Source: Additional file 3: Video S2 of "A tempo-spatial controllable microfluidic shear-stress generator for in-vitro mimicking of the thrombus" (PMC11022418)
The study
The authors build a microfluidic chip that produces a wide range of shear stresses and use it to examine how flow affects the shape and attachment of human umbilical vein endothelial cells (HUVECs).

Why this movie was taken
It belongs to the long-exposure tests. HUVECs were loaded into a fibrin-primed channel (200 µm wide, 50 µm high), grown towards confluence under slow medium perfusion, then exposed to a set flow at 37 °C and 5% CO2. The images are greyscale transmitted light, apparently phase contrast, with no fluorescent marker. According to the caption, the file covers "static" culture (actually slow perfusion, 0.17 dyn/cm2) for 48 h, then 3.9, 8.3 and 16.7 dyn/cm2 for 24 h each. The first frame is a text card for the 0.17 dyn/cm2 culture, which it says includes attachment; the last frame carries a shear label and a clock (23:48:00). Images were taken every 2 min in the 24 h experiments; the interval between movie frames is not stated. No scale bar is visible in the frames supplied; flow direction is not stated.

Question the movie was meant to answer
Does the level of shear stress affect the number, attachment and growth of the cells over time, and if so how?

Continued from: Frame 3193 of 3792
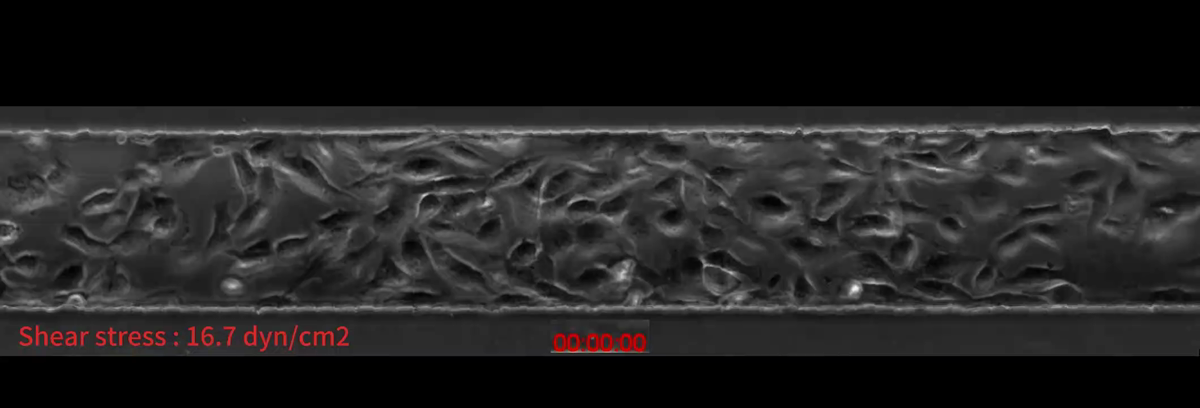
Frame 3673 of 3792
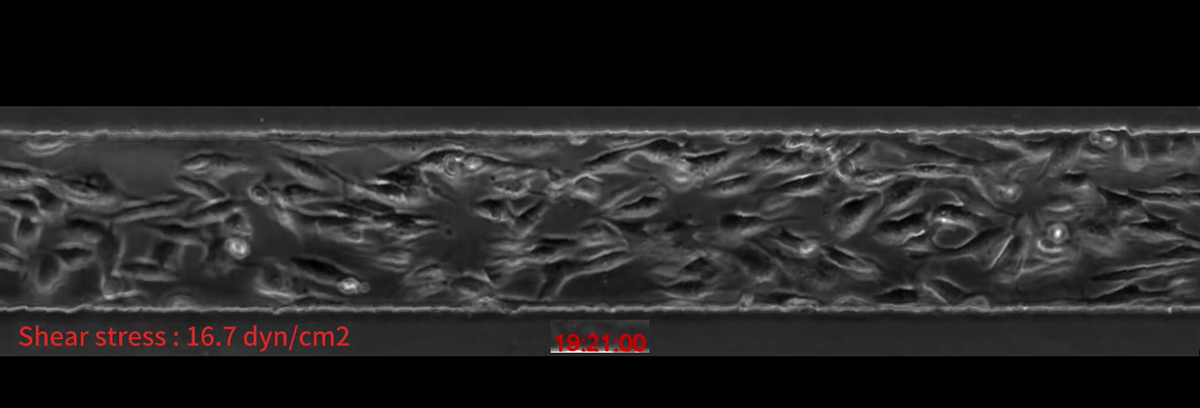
The HUVECs now align with the channel more fully than at any lower shear, and the layer stays attached through 19 h at 16.7 dyn/cm². Axes are still mixed at 3 h, lengthwise groups grow from about 6 to 9 h, and narrow, parallel spindles dominate by 13 h and persist. The orientation score rises from 0.54 to about 0.7 by 12–14 h and 0.77 at 17–19 h, above the 0.6 peak at 8.3. This pace suits remodelling of stress fibres, adhesions and junctions downstream of rapid mechanosensing, with VEGFR3-tuned signalling a likely contributor. Because this layer already had 24 h at 8.3, accumulated exposure or crowding could contribute alongside the higher force.

The layer also keeps creeping toward the same end of the channel, now at roughly 4 µm/h on average. Flow probably polarises migration along its axis, presumably downstream; passive dragging of weakly held bodies could add to it.

Alignment is incomplete: blocky cells remain near one end, and a few fan out obliquely near the other. There, spindles extend across much of a smooth gap seen at 9 h, probably by migration, although smooth areas persist elsewhere.

Bright, rounded cells are not generally stripped. Some new ones appear, while others travel with the layer: one compact body near the lower wall advances about 110 µm in 19 h and stays bright, so it is probably dying or dead yet still held. Some may be dividing, but clear daughters cannot be followed.

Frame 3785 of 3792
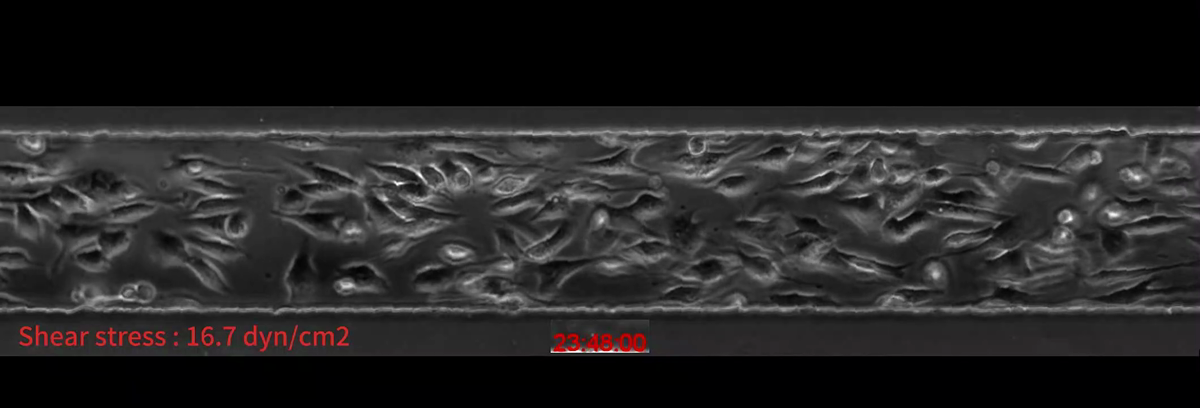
The HUVECs end 24 h at 16.7 dyn/cm² still largely attached and still mostly lengthwise: the orientation score is about 0.74, barely below its 0.77 peak. Against that stable order, a few spindles contract locally. Near one end, a long cell beside the lower wall shortens by about 22 h into a compact body, while an oblique neighbour draws in and stands across the channel by 22:57, trailing a thin strand. The smooth, probably bare spaces around them widen. This suggests RhoA-driven actomyosin contraction with rear adhesions releasing, and strands as retraction fibres or residual contacts. Stress, early death or ordinary migration could all trigger it.

Bright, rounded cells gather near the other end from about 20:42, and some remain at 23:48. At least one is present throughout these hours, favouring stress or death over ordinary mitosis. Another, near the contracting cells, holds its site until about 22 h, then is gone by 22:57, either swept off or re-spread.

Arterial-level shear therefore causes no wholesale stripping and no general loss of alignment. Because 8.3 dyn/cm2 came first, the local deterioration cannot be assigned to force rather than accumulated exposure or culture age.

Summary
HUVECs hold to fibrin, probably through integrins, while actomyosin shapes them and neighbours, crowding and flow compete to orient them. At 0.17 dyn/cm², rounded cells flattened within about 3–6 h and a few divided as early as 4 h. Division became frequent from about 22 h, with at least five mitoses between about 34.5 and 36.5 h, and the layer was somewhat more crowded at 47:48. At 3.9 dyn/cm², an already crowded layer stayed attached and divided without common alignment. At 8.3 dyn/cm², raised cells at the start proved to be dividing, spindles became common by 10 h, and alignment peaked at 12–17 h before slipping. A very large cell divided at 13–14 h, and a broad cell shrank and disappeared between 19:21 and about 22:00. The same layer then met 16.7 dyn/cm²: parallel spindles dominated by 13 h and persisted, consistent with slow cytoskeletal remodelling after rapid mechanosensing. At 8.3 and 16.7 the layer also crept along the channel toward one end, at roughly 3 and 4 µm/h. From about 20–22 h at 16.7 some cells contracted, gaps widened locally and bright, rounded cells gathered, but overall order held.

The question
The movie answers this partly. Attachment is clearest: most cells stayed on at every level, with only local losses or possible losses (frames 1393, 2193, 2993, 3785). In the paper's companion detachment movie, most cells even held through 4 min at 166.7 dyn/cm², and wholesale loss came only at about 500 and above. Shape differed with shear. An orientation score (0 no lengthwise bias, 1 all lengthwise) stayed near 0 at 3.9, peaked near 0.6 at 8.3 and reached about 0.77 at 16.7 dyn/cm² (frames 2081, 2881, 3673), staying near 0.74 at the end. Number and growth are less certain. A crude count of cell bodies rose by roughly 10% at 0.17 and by up to about a fifth at 8.3, and was roughly flat at 3.9 and 16.7, but starting densities, magnification and focus differed. Because 16.7 followed 8.3 on the same layer, with no matched low-flow control, force cannot be separated from accumulated exposure, crowding or culture age.

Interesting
1. Alignment and directed movement appeared together. Both were weak or absent at 3.9 and present at 8.3 and 16.7 dyn/cm², yet at 8.3 alignment slipped after about 17 h while the creep continued. Flow may therefore polarise migration more steadily than shape. I am fairly confident of the changes, not their cause or whether the creep is downstream. Tracking cell axes and paths in separate cultures at each shear, with flow reversed midway and with or without ROCK inhibition, would test this.

2. Some raised cells stayed for over 4 h at 3.9, 8.3 and 16.7 dyn/cm², and rounded mitotic cells kept their places, while one flat cell at 8.3 was lost after retracting. Failing adhesion may matter more than height alone. Confidence is moderate. Live labels for paxillin, caspase activity and DNA would separate attached, dying and mitotic cells.

3. A large, compartmented cell at 0.17 dyn/cm² stayed undivided for well over a day inside a smooth area nearly 200 µm long. Striations and a curved edge suggest that this is its own thin lamella rather than bare fibrin. It may be senescent or multinucleate. Persistence is clear; identity and lamella are inferences. Membrane, nuclear and β-galactosidase staining would test both.

